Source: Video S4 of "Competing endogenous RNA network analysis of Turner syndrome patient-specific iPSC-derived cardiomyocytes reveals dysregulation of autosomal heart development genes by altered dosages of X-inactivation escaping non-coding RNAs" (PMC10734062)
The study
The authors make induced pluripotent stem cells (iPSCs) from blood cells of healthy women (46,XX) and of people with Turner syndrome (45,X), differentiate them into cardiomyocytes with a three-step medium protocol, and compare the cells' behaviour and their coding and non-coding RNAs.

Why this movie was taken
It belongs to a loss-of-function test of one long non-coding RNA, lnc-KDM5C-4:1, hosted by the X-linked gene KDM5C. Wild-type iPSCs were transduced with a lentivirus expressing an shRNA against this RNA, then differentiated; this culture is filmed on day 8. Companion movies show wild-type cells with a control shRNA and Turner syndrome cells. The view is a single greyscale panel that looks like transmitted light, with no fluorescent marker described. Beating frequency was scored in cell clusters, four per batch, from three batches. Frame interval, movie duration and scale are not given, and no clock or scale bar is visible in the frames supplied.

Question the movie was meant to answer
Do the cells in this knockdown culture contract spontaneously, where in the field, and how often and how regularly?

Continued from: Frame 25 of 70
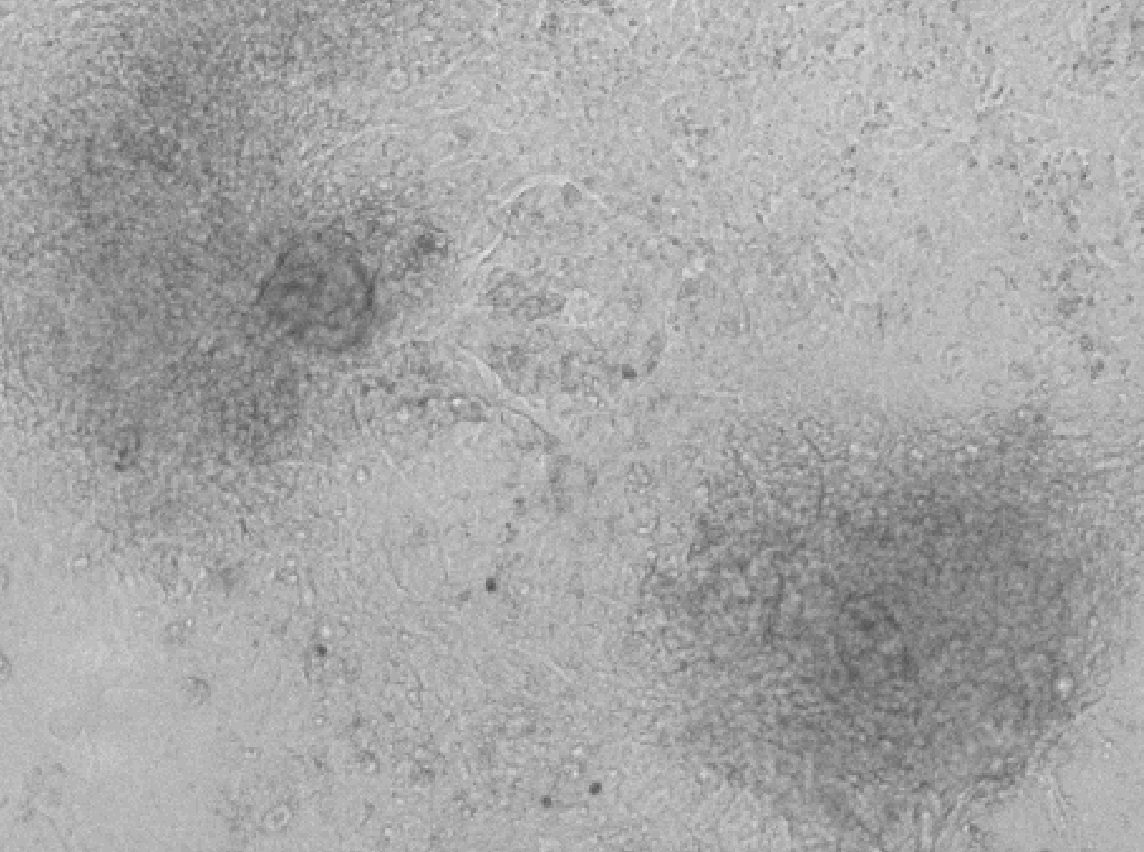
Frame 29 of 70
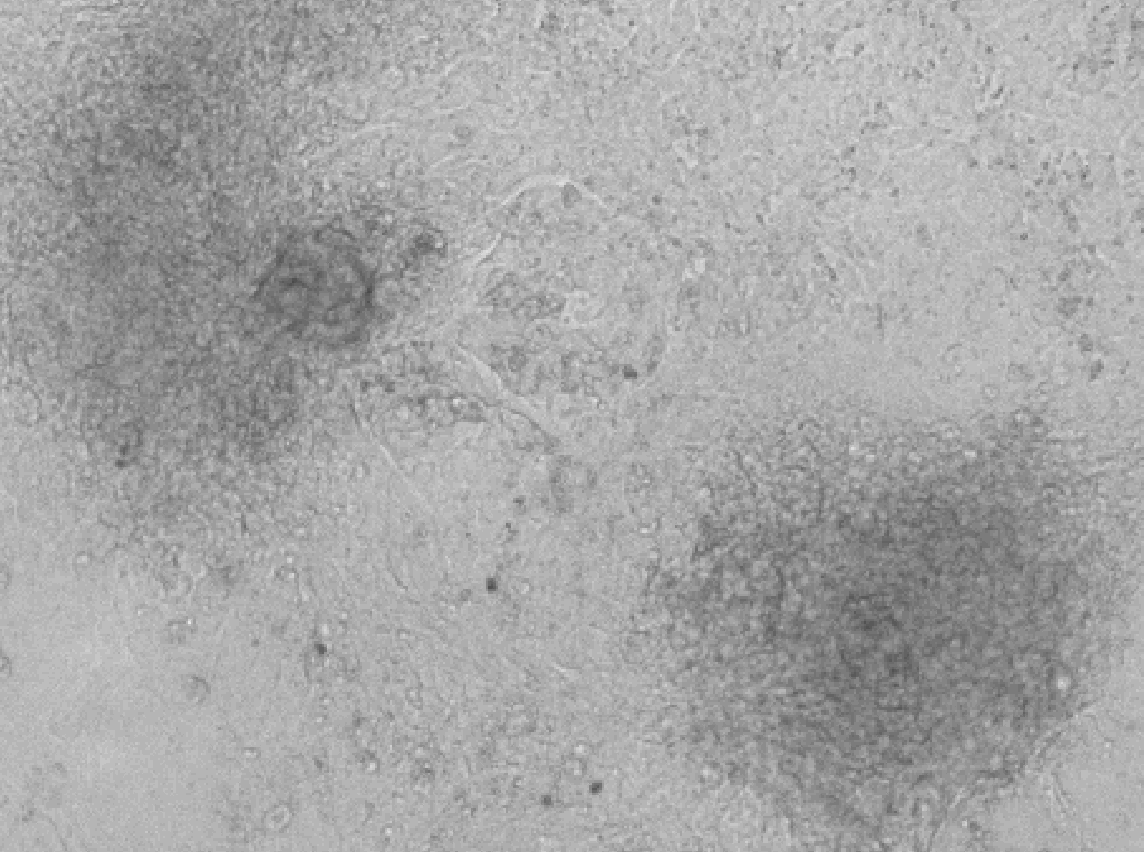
After a short rest, both mounds contract again together. From frame 26 to frame 28 the tissue sits still at its relaxed shape; by frame 29 the broad mound has lost about 2.9% of its area and the mound carrying the knot about 1.4%, all in one step. Border cells on opposite sides of the broad mound move toward each other, and the knot is towed by about 3% of its own width without changing its rim.

The change in texture across the field at this moment is the movement itself. Cardiomyocytes have probably reached threshold, released calcium and shortened nearly in unison, as coupling by gap junctions would allow. This contraction is as strong as the last, despite a rest only about four frames long, so calcium release seems to have recovered fully.

Onset comes about 9 frames after the one just before frame 20, against about 11 before that, so the rhythm of this knockdown culture is continuous but not exact.

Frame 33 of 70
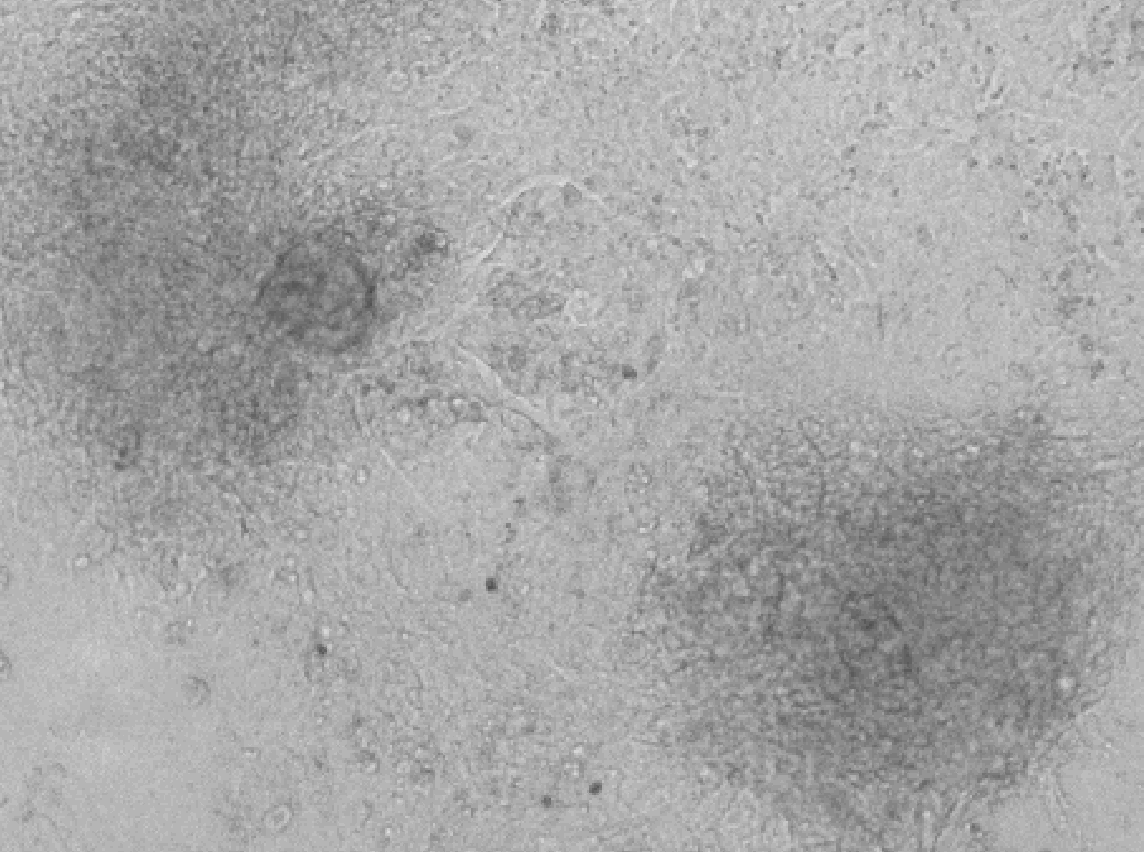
Both mounds hold and then relax. The broad mound stays 2–3% smaller through frame 32, loosening slightly at each step, and by frame 33 has regained its area while remaining displaced as a whole. The mound carrying the knot relaxes a little later, with about two fifths of its shortening left at frame 33, although the knot is nearly back at its resting place. The flank cell still lies well along the margin from its resting position, because recoil of the border lags behind lengthening of the muscle.

Cardiomyocytes are probably lowering calcium again, region by region. The order of events matches the preceding beats: rapid shared shortening, a hold of several frames, then uneven release. Repetition of the same spatial pattern suggests that the same muscle groups take part each time, with fixed differences in how fast each relaxes or how firmly it is anchored.

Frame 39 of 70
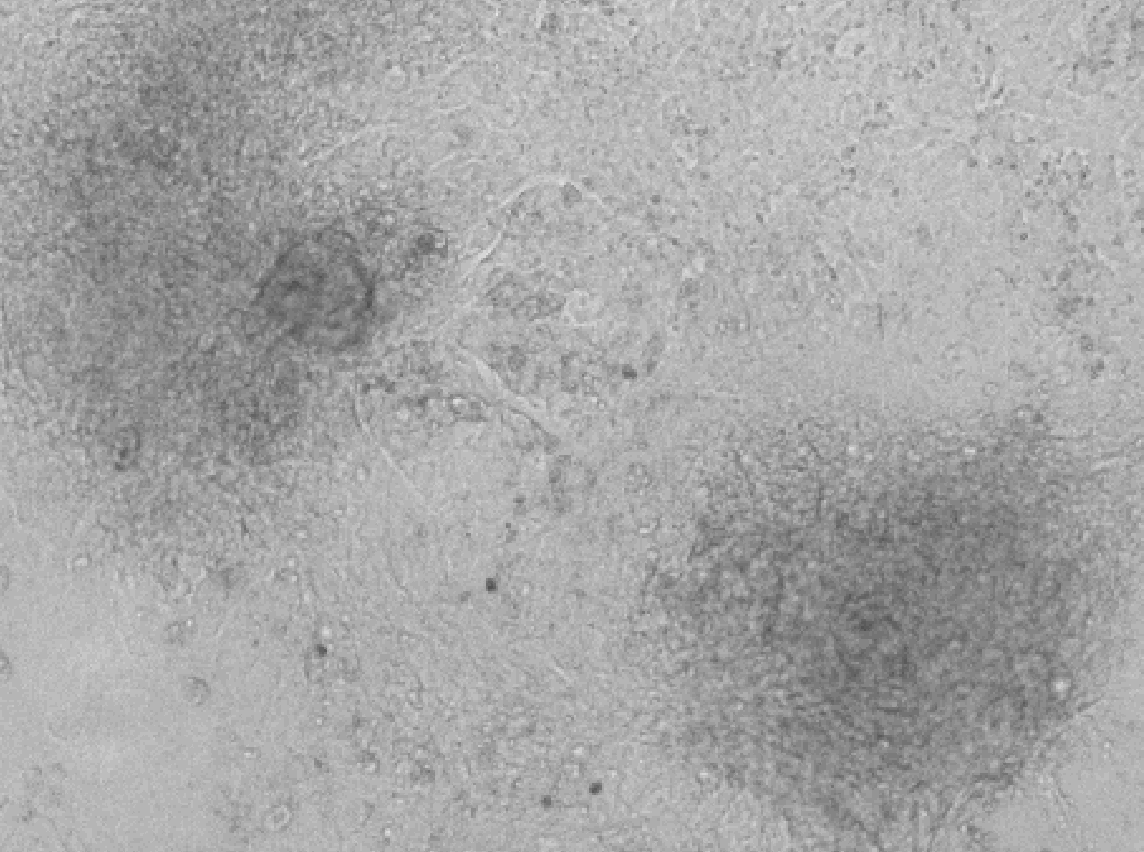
Both mounds finish recoiling, rest, and begin another contraction by frame 39. The quick step between frames 33 and 34 is the end of relaxation: the flank cell slides back to its resting place and the tissue then stays still from frame 35 to frame 38. At frame 39 the borders of the broad mound are pulled inward, with about 1.1% of its area lost so far, and the mound carrying the knot has started to shorten by about 0.6%. The sheet between them has not yet moved.

This frame catches the beat about 40% of the way through its shortening in both mounds, which shows how closely they are timed; the broad mound may lead slightly. Pacemaking cells probably reached threshold after a rest of about six frames, and calcium release is spreading through coupled cardiomyocytes.

Onset follows the one just before frame 29 by about 10–11 frames. The intervals so far, about 11, 9 and 11 frames, describe a moderately regular rhythm.

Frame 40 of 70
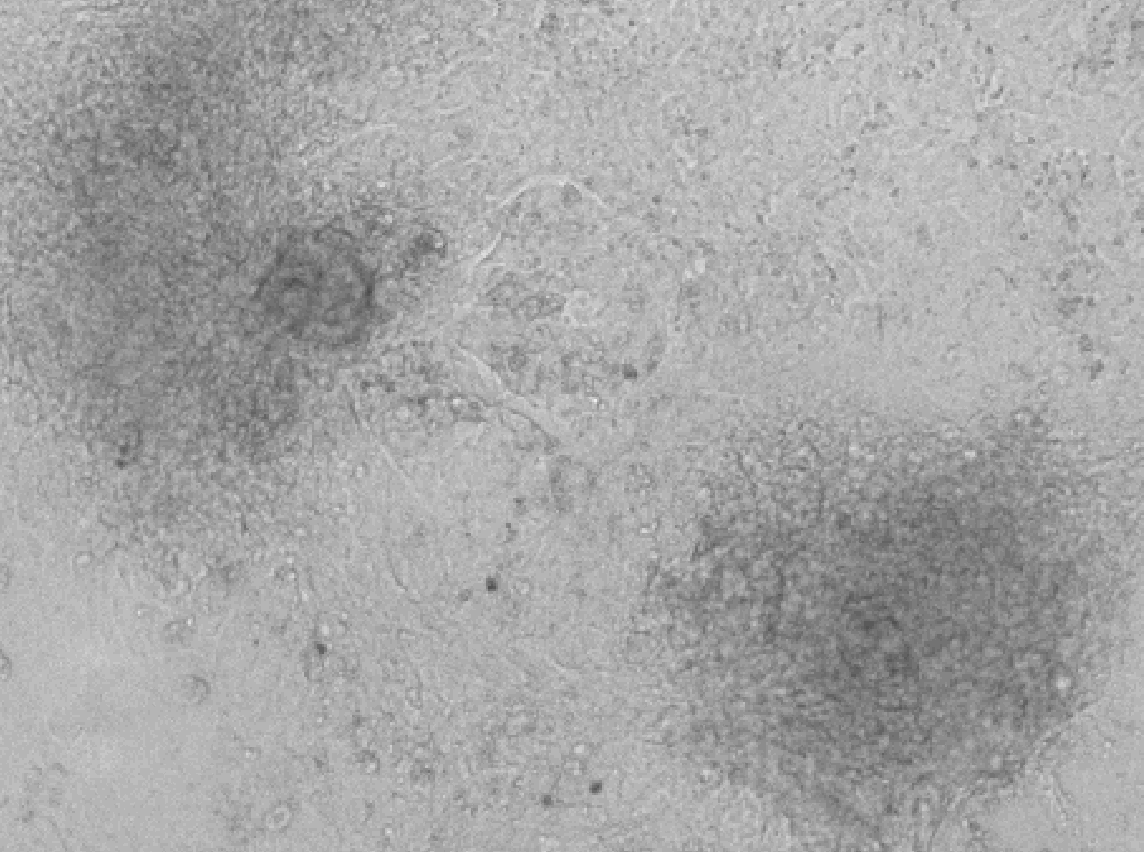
Both mounds reach full contraction. The broad mound is now about 3% smaller in area than at rest, its edge facing the thin sheet and the border opposite having been drawn together, and the mound carrying the knot has shortened by about 1.4%. The knot is towed by about 3% of its own width, and the body beside it is carried in the same way; the rim keeps its outline. The sheet between the mounds stretches by close to 1%.

Most of the shortening happens within two frames, as a rapid calcium-triggered release would produce. The amplitude matches the earlier beats in both mounds, so the number of cells recruited and the calcium released per beat appear stable even though the spacing of beats varies.

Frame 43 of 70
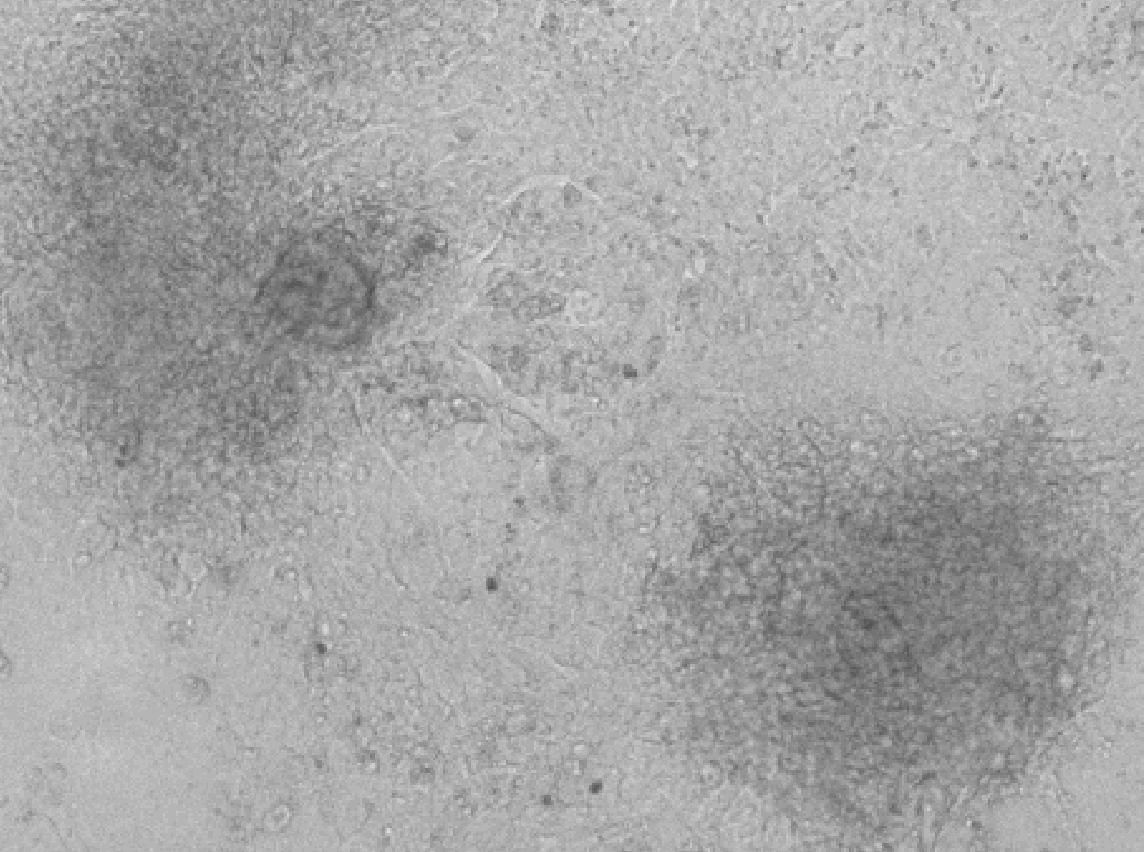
Both mounds hold their contraction and begin to relax. The broad mound stays about 2.5% smaller at frame 42 and about 1.5% smaller at frame 43; the mound carrying the knot lets go later, keeping most of its shortening at frame 43. The knot has already travelled part of the way back. The flank cell moves farther along the margin as the mound relaxes unevenly, which is a response to tissue still shortened near the border rather than a simple outward return.

Cardiomyocytes are probably clearing calcium at different rates in different regions, so tension is redistributed before it disappears. Strands in the sheet beside the mounds, which shorten or are pulled later than the mounds themselves, are still displaced and may prolong the pull on the border.

The same sequence has now accompanied each beat, which makes spontaneous contraction of both mounds secure, although the identity of the cells and the site of the pacemaker are not shown.

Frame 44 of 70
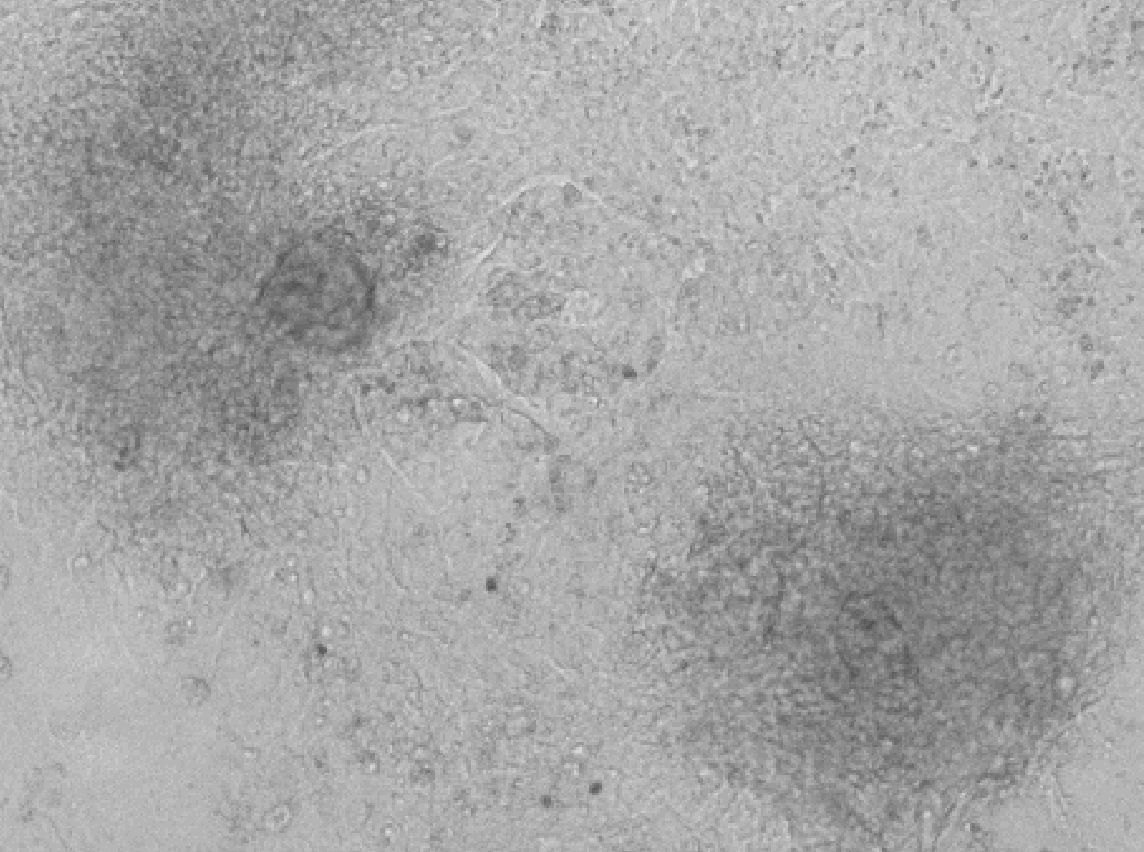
Both mounds are well into relaxation. The broad mound has regained its area but is still shifted toward its border, where the flank cell is only now sliding back; border cells opposite it remain displaced. The mound carrying the knot keeps about a third of its shortening, and the knot is close to its resting place. Dark bodies in the open sheet hardly move, so these differences belong to the tissue.

Muscle in the broad mound's core has probably cleared enough calcium to lengthen, while a shortened band near the border lets go last. As in the earlier beats, lengthening comes before the final slide home. The contraction has lasted about five frames, much like the earlier ones.

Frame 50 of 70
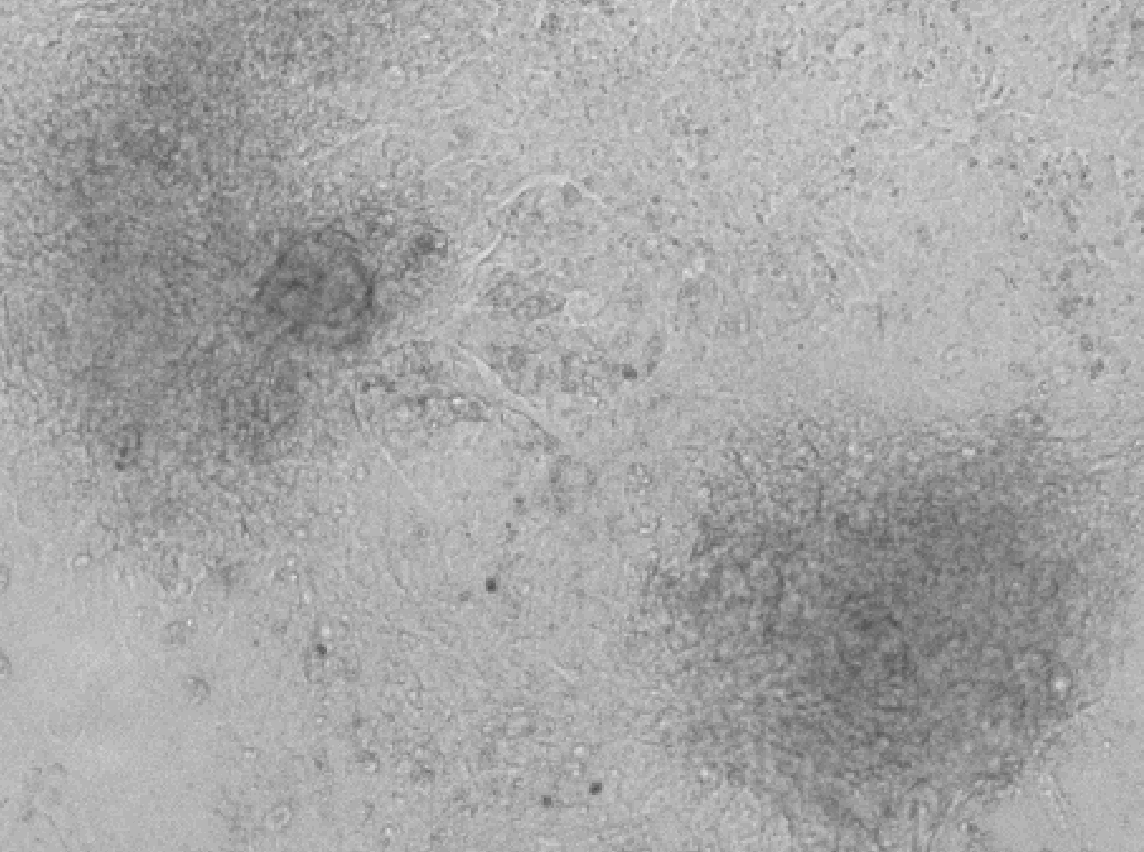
Both mounds complete their recoil, rest, and start another contraction at frame 50. The step between frames 44 and 45 brings the flank cell back along the margin to its resting place, and from frame 46 to frame 49 the tissue is nearly motionless, as expected while calcium is low and pacemaking cells approach threshold. At frame 50 the broad mound has already lost about 2% of its area and the mound carrying the knot about 0.9%, with the knot starting to move.

This is shared onset of a full beat, not a weak one: both mounds are about 60–70% of the way to the shortening reached before. Border cells on opposite sides of the broad mound converge, which traction by non-muscle cells would not do so fast.

Onset follows the previous one by about 10–11 frames, the same as the interval before it. So far the intervals are about 11, 9, 11 and 11 frames, and the knockdown culture beats with a fairly steady rhythm.

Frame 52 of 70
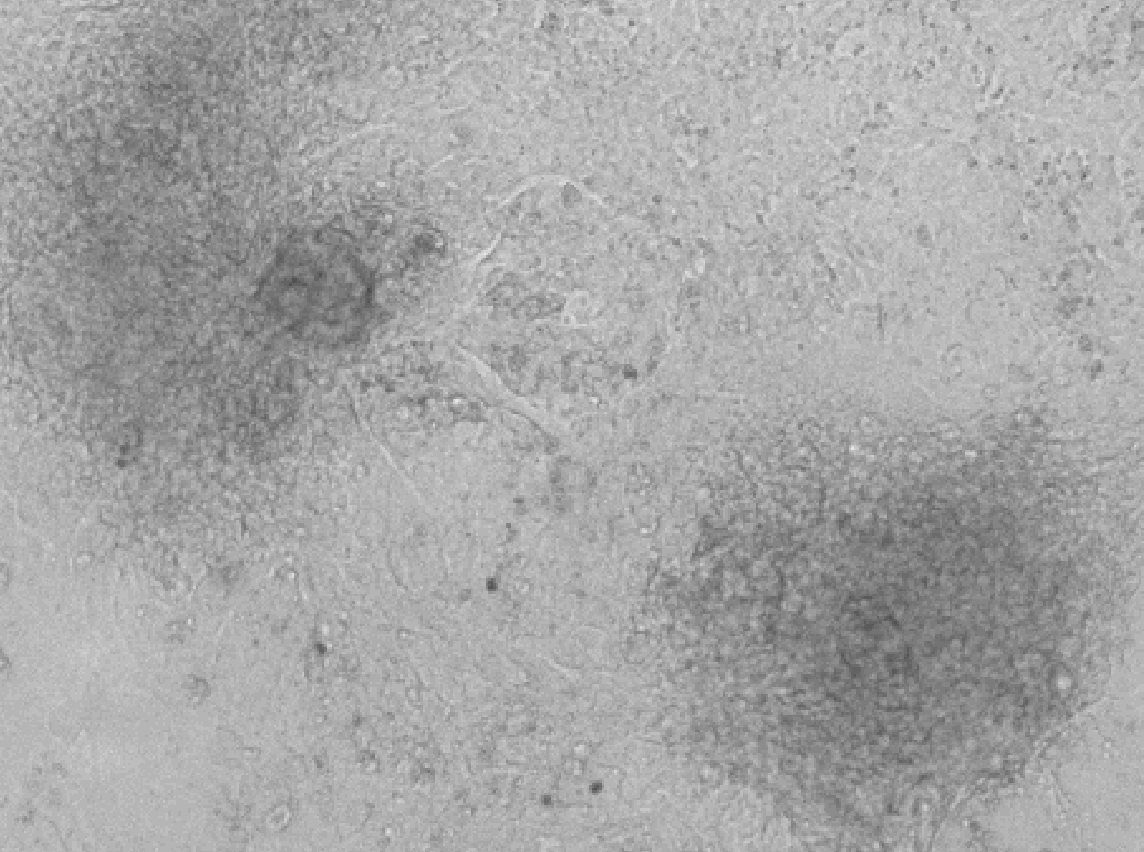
Both mounds reach full contraction. Between frames 50 and 52 the broad mound tightens from about 2% to 3% area loss and the mound carrying the knot from about 0.9% to 1.5%, and the knot is towed farther from its resting place. The sheet between the mounds is stretched by about 1%, and strands beside them start to be displaced later than the mounds themselves.

Rising calcium is probably still recruiting sarcomeres, while border cells and matrix are pulled in behind them. The flank cell has begun to slide along the margin, as it has during the hold of each beat; this is movement within a contracted mound, not relaxation. The strength in both mounds equals that of earlier beats.

